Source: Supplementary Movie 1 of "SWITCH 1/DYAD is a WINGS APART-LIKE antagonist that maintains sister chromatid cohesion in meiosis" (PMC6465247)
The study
The authors use live imaging of fluorescent reporters, mutants and protein-binding assays in Arabidopsis thaliana to ask how cohesin, the ring complex that holds sister chromatids together, is regulated on chromosomes during meiosis. One factor they study is WAPL, a cohesin dissociation factor.

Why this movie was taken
It is the wild-type reference, to be compared with the same reporter in wapl1 wapl2 double mutants (a separate movie). It shows male meiocytes inside an anther of a dissected living flower bud, by confocal microscopy. Green is REC8-GFP, a functional reporter for the meiosis-specific kleisin subunit of cohesin. There is one panel and one channel; the paper does not identify the green signal at the edges of the field. The movie starts at leptotene and runs 25 h, one frame every 30 min; the printed clock goes from -1440 to 60 min. Zero is presumably metaphase I, as in the paper's quantification. Scale bar 10 µm.

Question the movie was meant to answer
How do the amount and distribution of REC8-GFP in male meiocytes behave over time during meiosis I in the wild type?

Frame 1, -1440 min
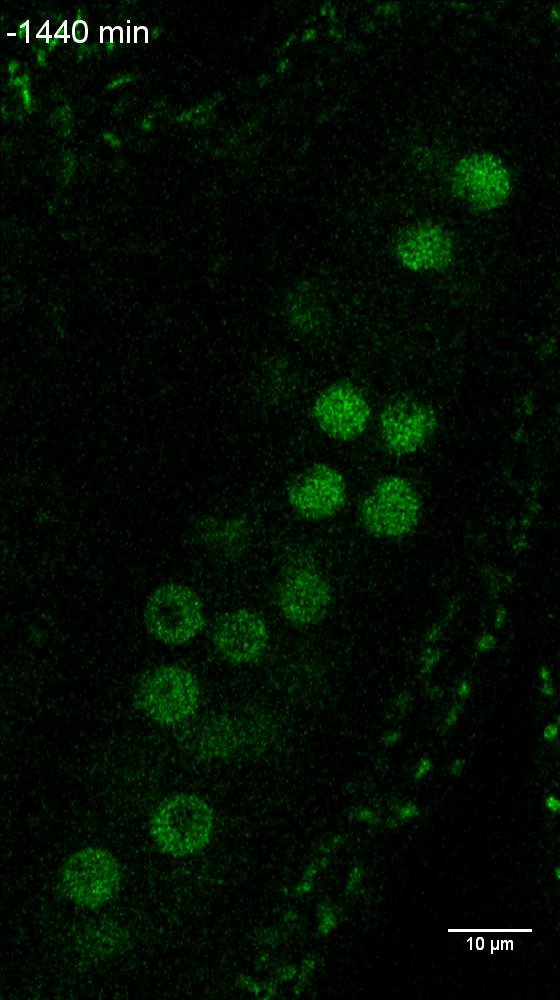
Male meiocytes fill the anther locule in a column, with the dark band between them and the anther wall probably including the tapetum, which nourishes them. Each meiocyte has replicated its DNA, and cohesin rings closed by the kleisin REC8 hold its sister chromatids together. In meiosis generally, this cohesin also helps build the chromosome axis on which homologues pair and recombine. At anaphase I separase cleaves arm REC8 so homologues can part, while protected centromeric REC8 keeps sisters joined until meiosis II. WAPL offers another exit in other systems, opening rings without cutting the kleisin. The movie asks how much REC8 leaves before anaphase, and when, with WAPL present.

At leptotene, the meiocytes hold abundant REC8-GFP in round nuclei about 7 µm across, and their cytoplasm is almost dark. REC8 fills the nuclei as a fine, grainy mesh without resolved threads, as expected of long, thin, unpaired axes, though an unbound nucleoplasmic pool could contribute. Several nuclei show a dark, roughly central hole, most likely the nucleolus, which contains little chromatin; others are probably cut above or below it, and the faintest nuclei lie out of focus. The small bodies in the outer tissue are probably autofluorescent plastids rather than REC8.

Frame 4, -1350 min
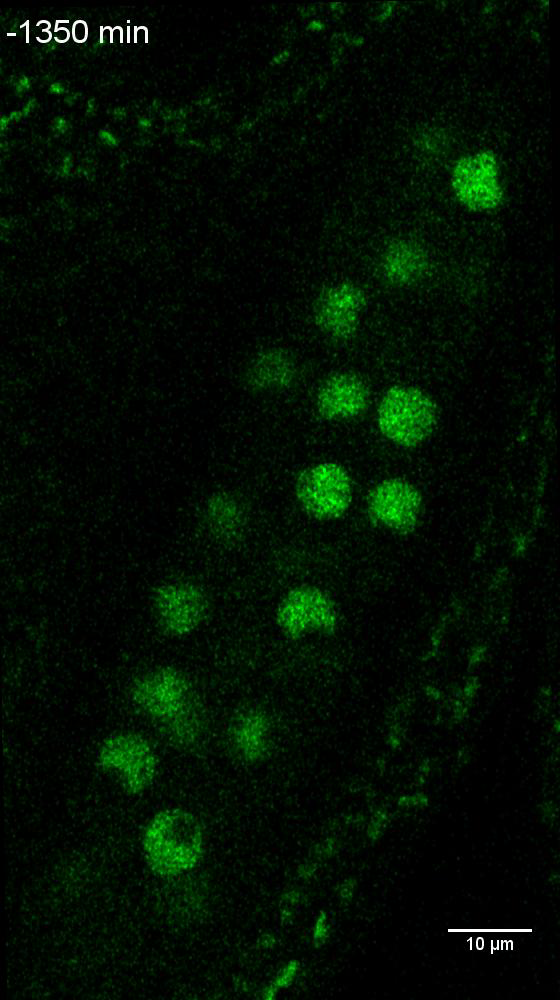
The meiocytes are reorganising their nuclei as they move through leptotene: the nucleolus appears to be shifting from the centre to the nuclear edge, leaving REC8-bearing chromatin to one side. Central holes in REC8 have given way to an off-centre hole in the lowest clear nucleus and to notches at the rim of several others, which now look like crescents. In other live studies of Arabidopsis male meiosis, this nucleolar move marks late leptotene (PMC6559805). The change is not perfectly synchronous: one meiocyte was notched by -1410 min, while two others, both in the lower locule, still had nearly central holes at -1380 min. The section plane wanders, so a single notch is weak evidence, but their spread across the locule supports a real shift.

REC8 is accumulating at the same time. The brightest nuclei are about 40% brighter than at -1440 min in the upper, middle and lower locule alike, while the plastid-like bodies outside hardly change, so focus or detection is an unlikely cause. The meiocytes are probably still making REC8 and loading it, though a growing unbound nuclear pool would look the same. Separate threads are unresolved.

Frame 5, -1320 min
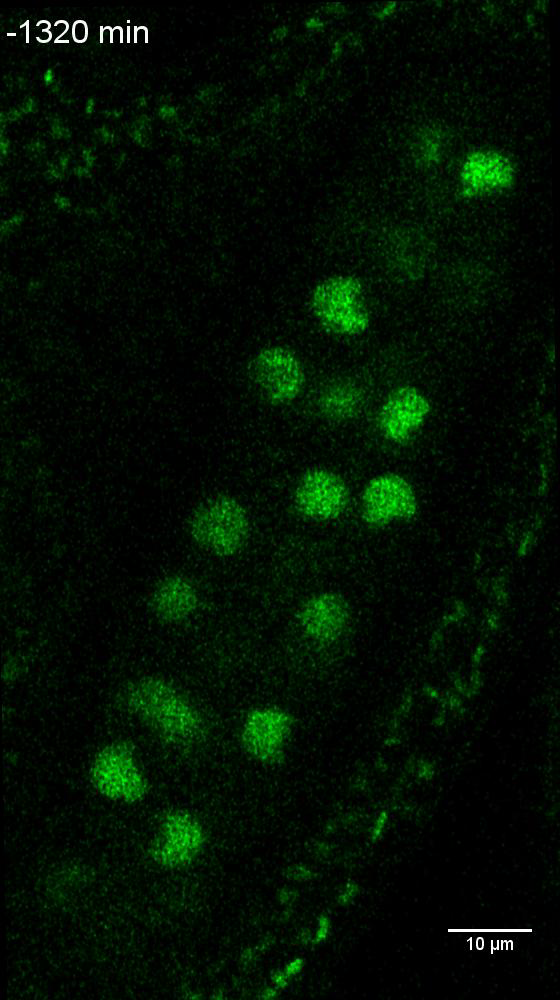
The meiocytes continue the nucleolar shift, and REC8 keeps building up in their nuclei. No clear nucleus now shows an enclosed central hole: the lowest one, which was ringed around its off-centre nucleolus, has become a smaller, unringed patch. Several others, including the topmost and a pair midway along the locule, have a notch or flattened side, as expected if the nucleolus sits against the envelope. The lowest nucleus alone proves little, because a section that misses the nucleolus would look the same.

Neighbouring nuclei change brightness in opposite directions. Two in the upper locule fade while others beside them and lower down brighten, and the deeply notched nucleus midway down dims and rounds. Nuclei are probably moving through the optical section, by drift or by movement within their cells. Beneath these exchanges the cohort still gains: its brightest nuclei now stand about half again as bright as at -1440 min, so accumulation outweighs any loss. REC8 remains a grainy mesh without resolvable threads, so the movie gives no sign yet of WAPL-dependent removal.

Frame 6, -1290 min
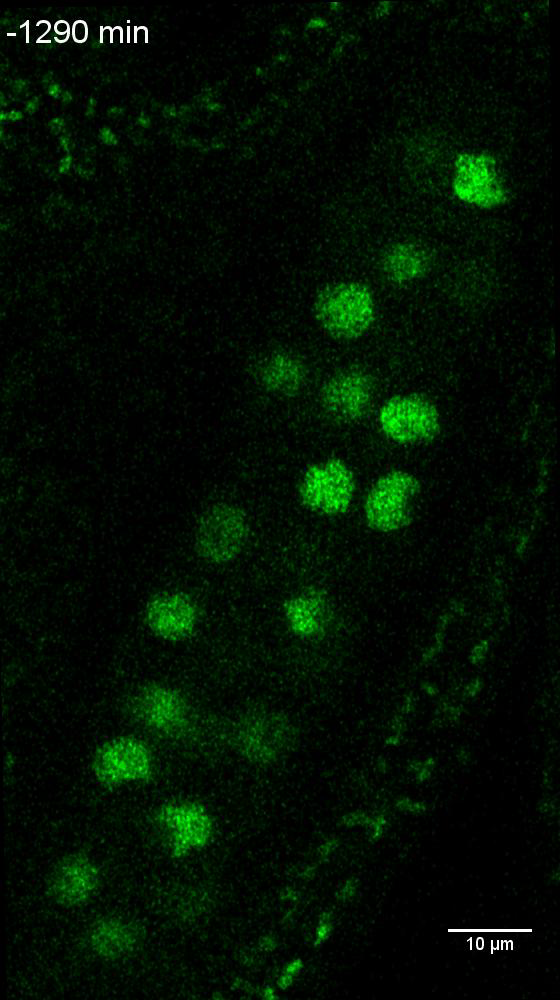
The meiocytes keep REC8 on their chromatin while the nucleolus-sized gap stays at the nuclear edge in several cells, consistent with continued progress through leptotene. The gap is deeper in some of them: one nucleus near the lower end of the locule is now indented from below, its upper-left neighbour has a flattened to concave lower side, and one of the midway pair has a clear bite. These indentations face different ways in different cells, and in the lower nucleus and the midway one the opening has changed direction since -1320 min. The chromatin, or the whole nucleus, is probably turning within the cell, although a shifting section could mimic this. Meiotic prophase nuclei are known to be mobile in other work.

REC8 is still accumulating, with the brightest nuclei now nearly 60% above their level at -1440 min. It looks slightly clumpier in the best-focused nuclei but forms no separate threads. One lower meiocyte fades to a broad haze while others at the locule's end brighten, fitting movement through focus rather than cohesin release.

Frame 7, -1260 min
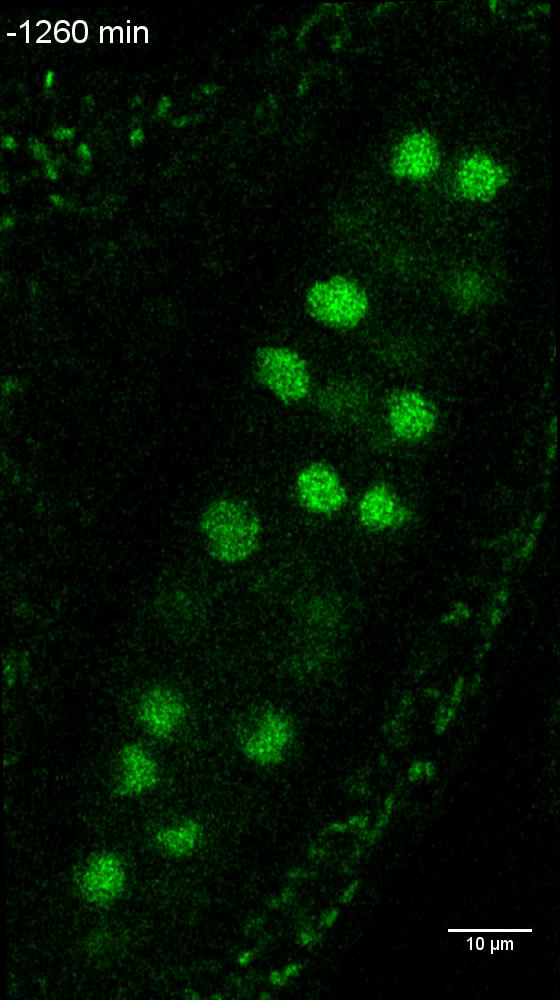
The meiocytes bring REC8 to about its highest level here, some 60% above that at -1440 min, so loading or accumulation is probably nearly complete. Individual cells still vary: two nuclei in the lower-middle of the locule fade almost to haze, while one to their upper left, one below them and another at the top come up bright. Because gains and losses occur side by side, this again fits nuclei crossing the optical section; cohesin removal should dim the whole cohort.

The nucleolus-sized gap also changes from section to section. The topmost nucleus and one of the midway pair lose their clear notches, and the lower indented nucleus becomes a small wedge opening upward rather than downward. Its upper-left neighbour, flat below before, is now hollowed on its left. Nuclei may be turning, but a shifted section explains the smaller profiles equally well, so the deepening of gaps I described at -1290 min was probably not real progress. REC8 remains grainy, without threads, so axes are probably still long and thin.

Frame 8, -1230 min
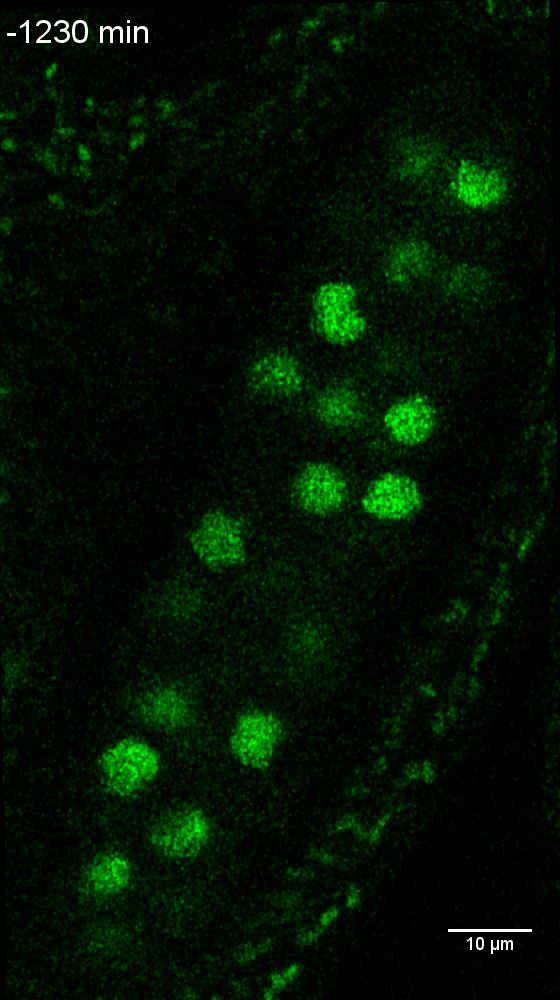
The meiocytes still carry their nucleoli against the nuclear edge, with REC8-bearing chromatin packed beside them. The upper-middle nucleus, a full oval half an hour ago, is now a clear crescent opening toward the anther wall on its right, and the upper right nucleus has a notch at its top. Gaps this size, about 2 µm, are unlikely to form from nothing in 30 min. The section, or a turn of the nucleus, has probably brought an already peripheral nucleolus into view, so the smaller gaps at -1260 min did not mean that nucleoli had moved back.

REC8 again shows no cohort-wide loss: the uppermost nucleus fades to haze and one in the upper locule dims, while the right-hand member of the midway pair and a lower meiocyte come up larger and brighter. The crescent nucleus looks slightly stringy, perhaps hinting at axes gathering into threads, but similar grain is close to the noise and no continuous thread can be followed.

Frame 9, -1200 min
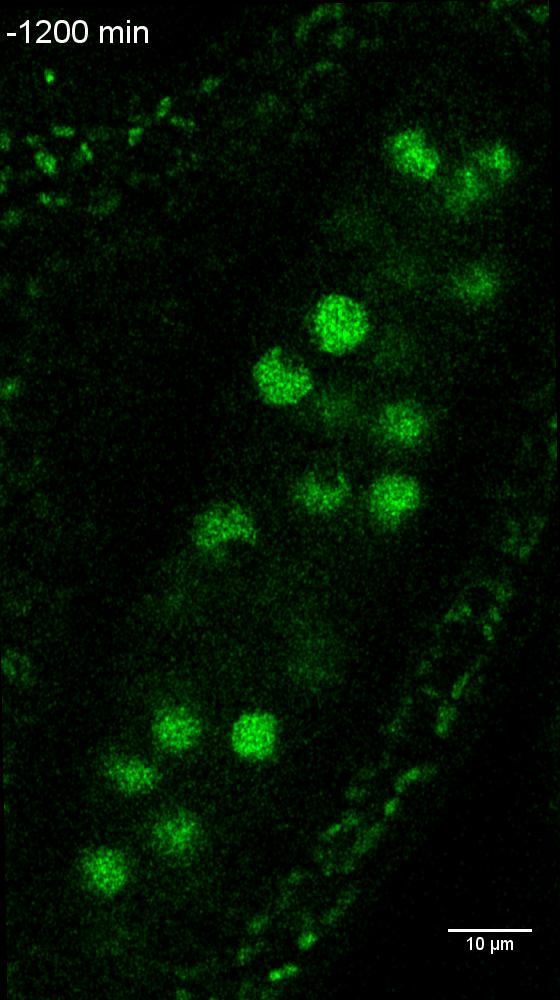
The meiocytes remain in early prophase with their nucleoli at the nuclear edge, and this now looks like the general state of the cohort. Three nuclei that were nearly full profiles half an hour ago have become crescents or cups: the one to the lower left of the former crescent opens up and to the right, the left member of the midway pair opens upward, and the next one down the locule opens downward. The former crescent has meanwhile filled into an even disc. Gaps appearing and closing together suggest that nuclei are turning or crossing the section, rather than that nucleoli are moving in and out.

REC8 stays on the chromatin. The uppermost nucleus brightens as the notched one beside it gives way to two dimmer patches, probably a nucleus cut across its nucleolus or two neighbours overlapping, not a division. In the sharpest nuclei REC8 forms a fine mesh, but axes still cannot be followed as threads.

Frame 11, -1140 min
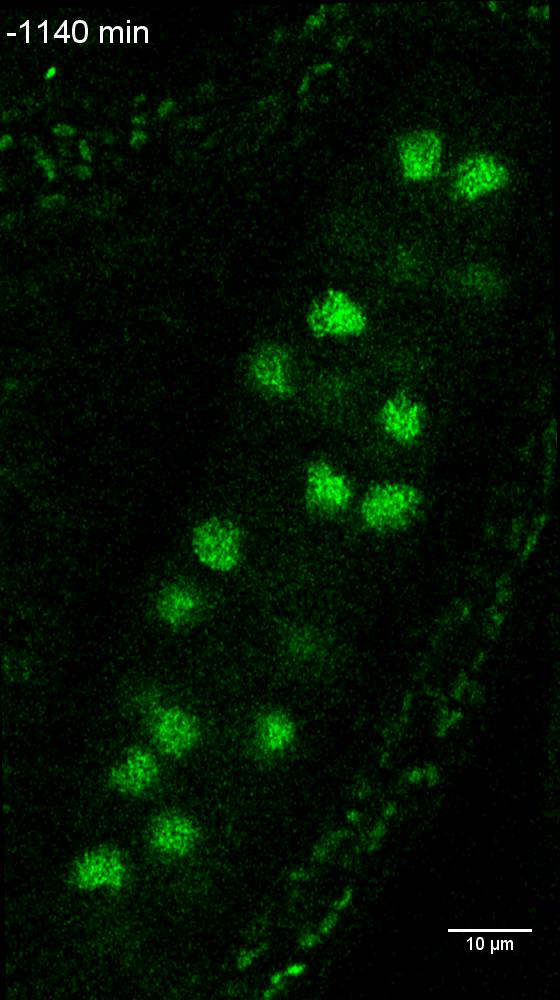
The meiocytes keep their REC8 through this hour, at the high level reached by -1260 min, and their axes show no general change. In the nucleus that opened downward at -1200 min, now a full disc, and in both members of the midway pair, REC8 looks like short, streaky segments rather than even grain. This could hint at axes shortening and thickening in these cells, but no strand can be followed across a nucleus, better focus could sharpen the texture, and the cohort as a whole is no coarser than before.

Nucleoli probably remain peripheral. The cups midway down the locule have filled in, while the upper-middle nucleus that was an even disc is now flattened and indented below, and the lowest one has a notch on its lower side. The two dim patches near the top have become one compact oval, supporting a single nucleus cut across its nucleolus over two neighbours.

REC8 still shows no cohort-wide loss: one nucleus emerges from near-darkness in the lower-middle locule as two others dim, again fitting movement through the section.

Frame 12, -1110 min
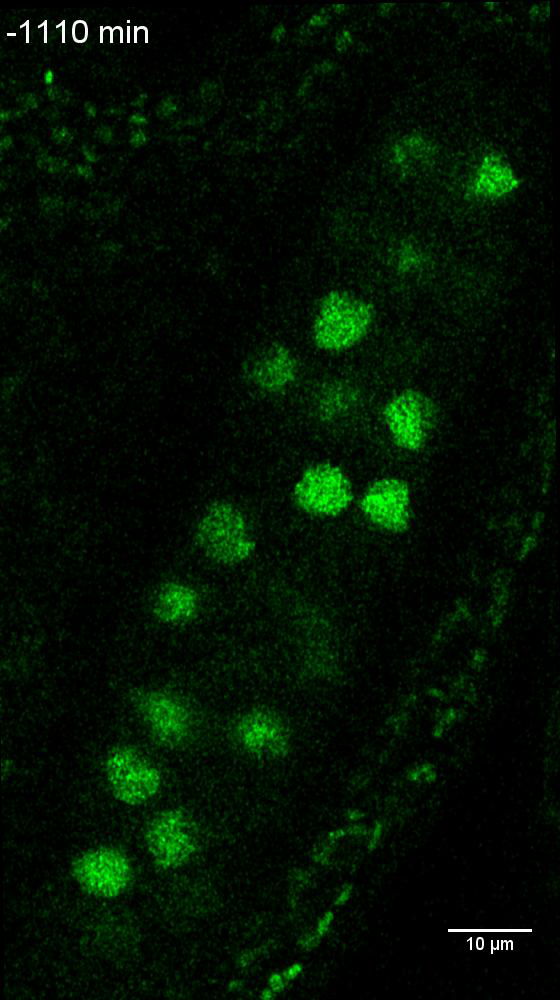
The meiocytes hold their REC8 through this half hour, and the axes show no clear step toward threads. REC8 still looks like short strands in the nucleus just above the midway pair, but it forms a fine, even mesh in the upper-middle nucleus and in the left member of the pair, which was streaky before. Streaks that come and go within 30 min in single nuclei are more likely focus or noise than lasting axis change.

Nucleoli probably stay at the nuclear edge. The upper-middle and lowest nuclei have filled out from indented profiles, while the right member of the pair has narrowed to a wedge and its neighbour down to the left is now notched on its right. This fits turning nuclei or a shifted section.

The upper-left nucleus drops to haze within 30 min, but nearby meiocytes keep strong REC8 and one lower nucleus brightens, so it has probably left the focal plane rather than shed cohesin.

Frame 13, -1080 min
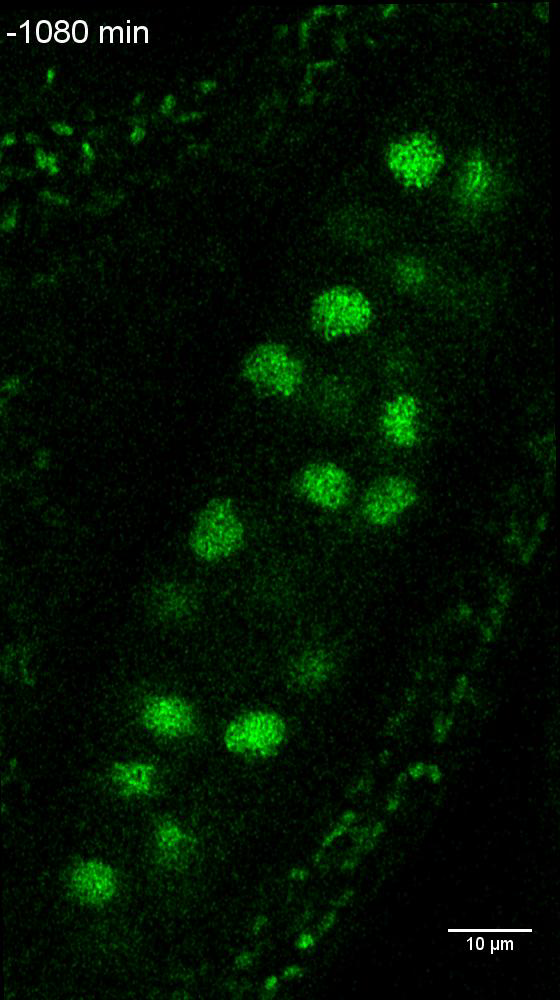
The meiocytes now show the first REC8 strands that can be followed for a few micrometres, so their axes are probably gathering into threads late in leptotene. In the upper right nucleus, two roughly parallel strands, about 3 to 4 µm long and 1 µm apart, stand out from a dimmer haze. In the upper-middle nucleus, a strand curves along the left end of a newly flattened lower side, probably where the nucleolus lies. The parallel strands could be two axes, or two stretches of one, but nothing here shows that they are homologues pairing. Most other nuclei remain a fine mesh, so the change is local, and a favourable section or nuclear movement during the scan could contribute.

The left nucleus at the top, hazy at -1110 min, is again bright and reticulate, supporting the view that it had left focus without shedding cohesin. Lower in the locule, one nucleus brightens while another fades, so there is still no cohort-wide REC8 loss.

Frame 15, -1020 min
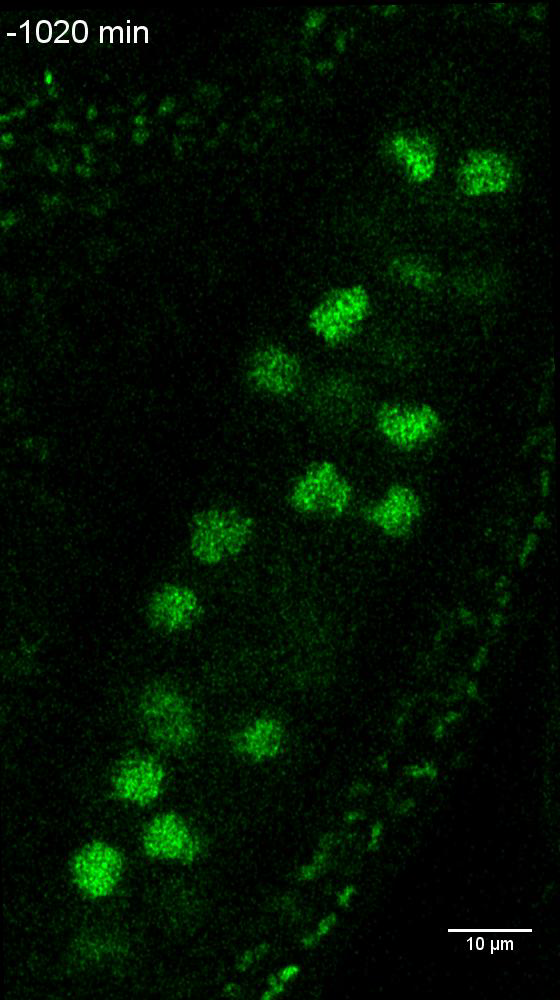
The meiocytes keep REC8 on axes that are probably gathering into threads, but threads show only where the section happens to separate them. In the lower-left locule, a nucleus with a small looped strand at -1080 min showed a forked figure with arms 2 to 3 µm long at -1050, and is now a full, meshed disc. The upper right nucleus likewise went from parallel strands to a fuller meshed oval. Axes are unlikely to disperse in 30 min, so a shallow or nucleolus-crossing cut probably isolates strands that overlap in a fuller section. Thread visibility is therefore a poor clock here.

Nucleoli probably stay peripheral: the top left and upper-middle nuclei have become wedges or bars, and the left member of the midway pair changed from a notch above to one below, as a turning nucleus would.

REC8 brightens steadily in one lower-middle nucleus and at the locule's lower end while two neighbours dim, so WAPL-dependent loss is still not evident.

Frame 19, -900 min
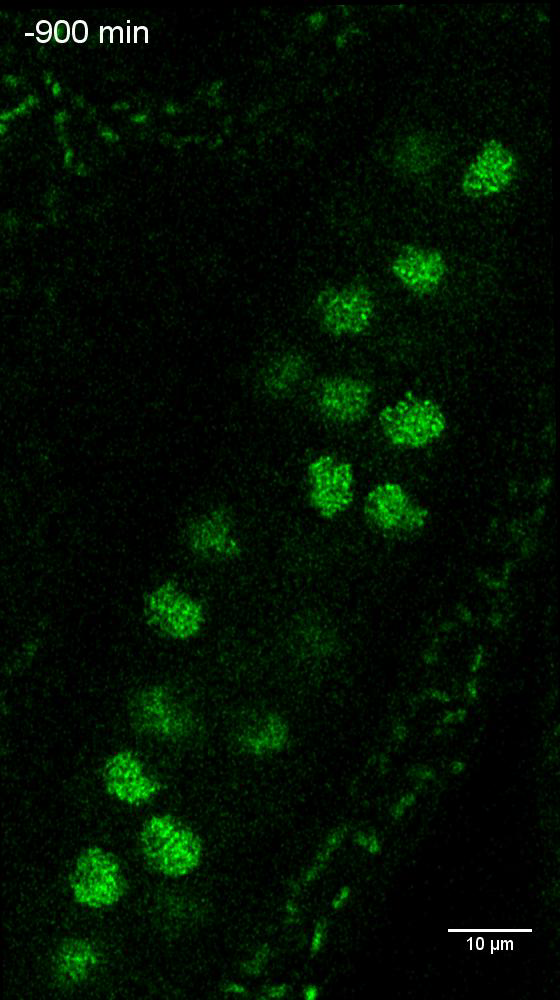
The meiocytes are probably gathering their REC8-bearing axes into coarser threads, consistent with late leptotene moving toward zygotene. REC8 now forms short, beaded strands with dark gaps between them in the top right nucleus, the upper-middle nucleus, the one near the anther wall, both members of the midway pair and the lower cluster. Several of these are nearly full profiles, so a shallow cut no longer explains the strands as well as it did at -1020 min. Better focus could still contribute, and pairing cannot be judged.

Nucleoli probably remain peripheral while nuclei turn. The nucleus near the wall went from a bean and then a crescent, both hollowed below, to a full disc, and the left midway nucleus moved its notch from below to above before filling and then narrowing to an upright bar.

REC8 may be starting to decline at the upper end. The brightest nuclei there are about a quarter dimmer than around -1150 min, while those at the lower end are near their highest level. Focus still moves single nuclei in and out, as when a neighbour emerges below the top pair, so this is only a hint of loss, perhaps in cells further ahead in meiosis.

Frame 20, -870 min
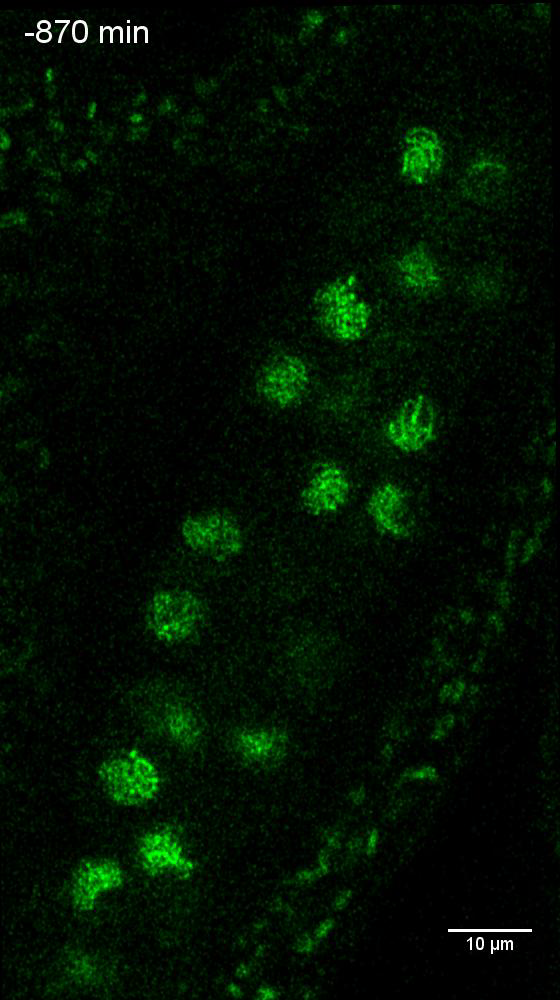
The meiocytes now show REC8 on continuous threads, the clearest evidence so far that their chromosome axes have become distinct linear structures, as expected around the leptotene-zygotene transition. In the nucleus near the anther wall, the beaded mesh of -900 min has given way to looping strands, some about 4 to 5 µm long, with dark gaps between them. The top left nucleus, hazy before, shows curved strands that partly follow its edge, so some axes probably run just beneath the nuclear envelope. The wall nucleus also has a narrower profile, so a favourable cut may contribute, and several neighbours still look reticulate. Whether any strand is one axis or two synapsed homologues cannot be told.

The two lower nuclei have gone from nearly full discs to hollowed profiles, fitting peripheral nucleoli in nuclei that turn or cross the section.

REC8 is now dropping a little across the cohort. Single nuclei still trade brightness, as when the top right one fades to a faint arc while its left neighbour brightens, but the brightest nuclei together stand about a fifth below their earlier level and the lower end is slightly dimmer too. One frame alone would not establish a loss, because focus varies this much.

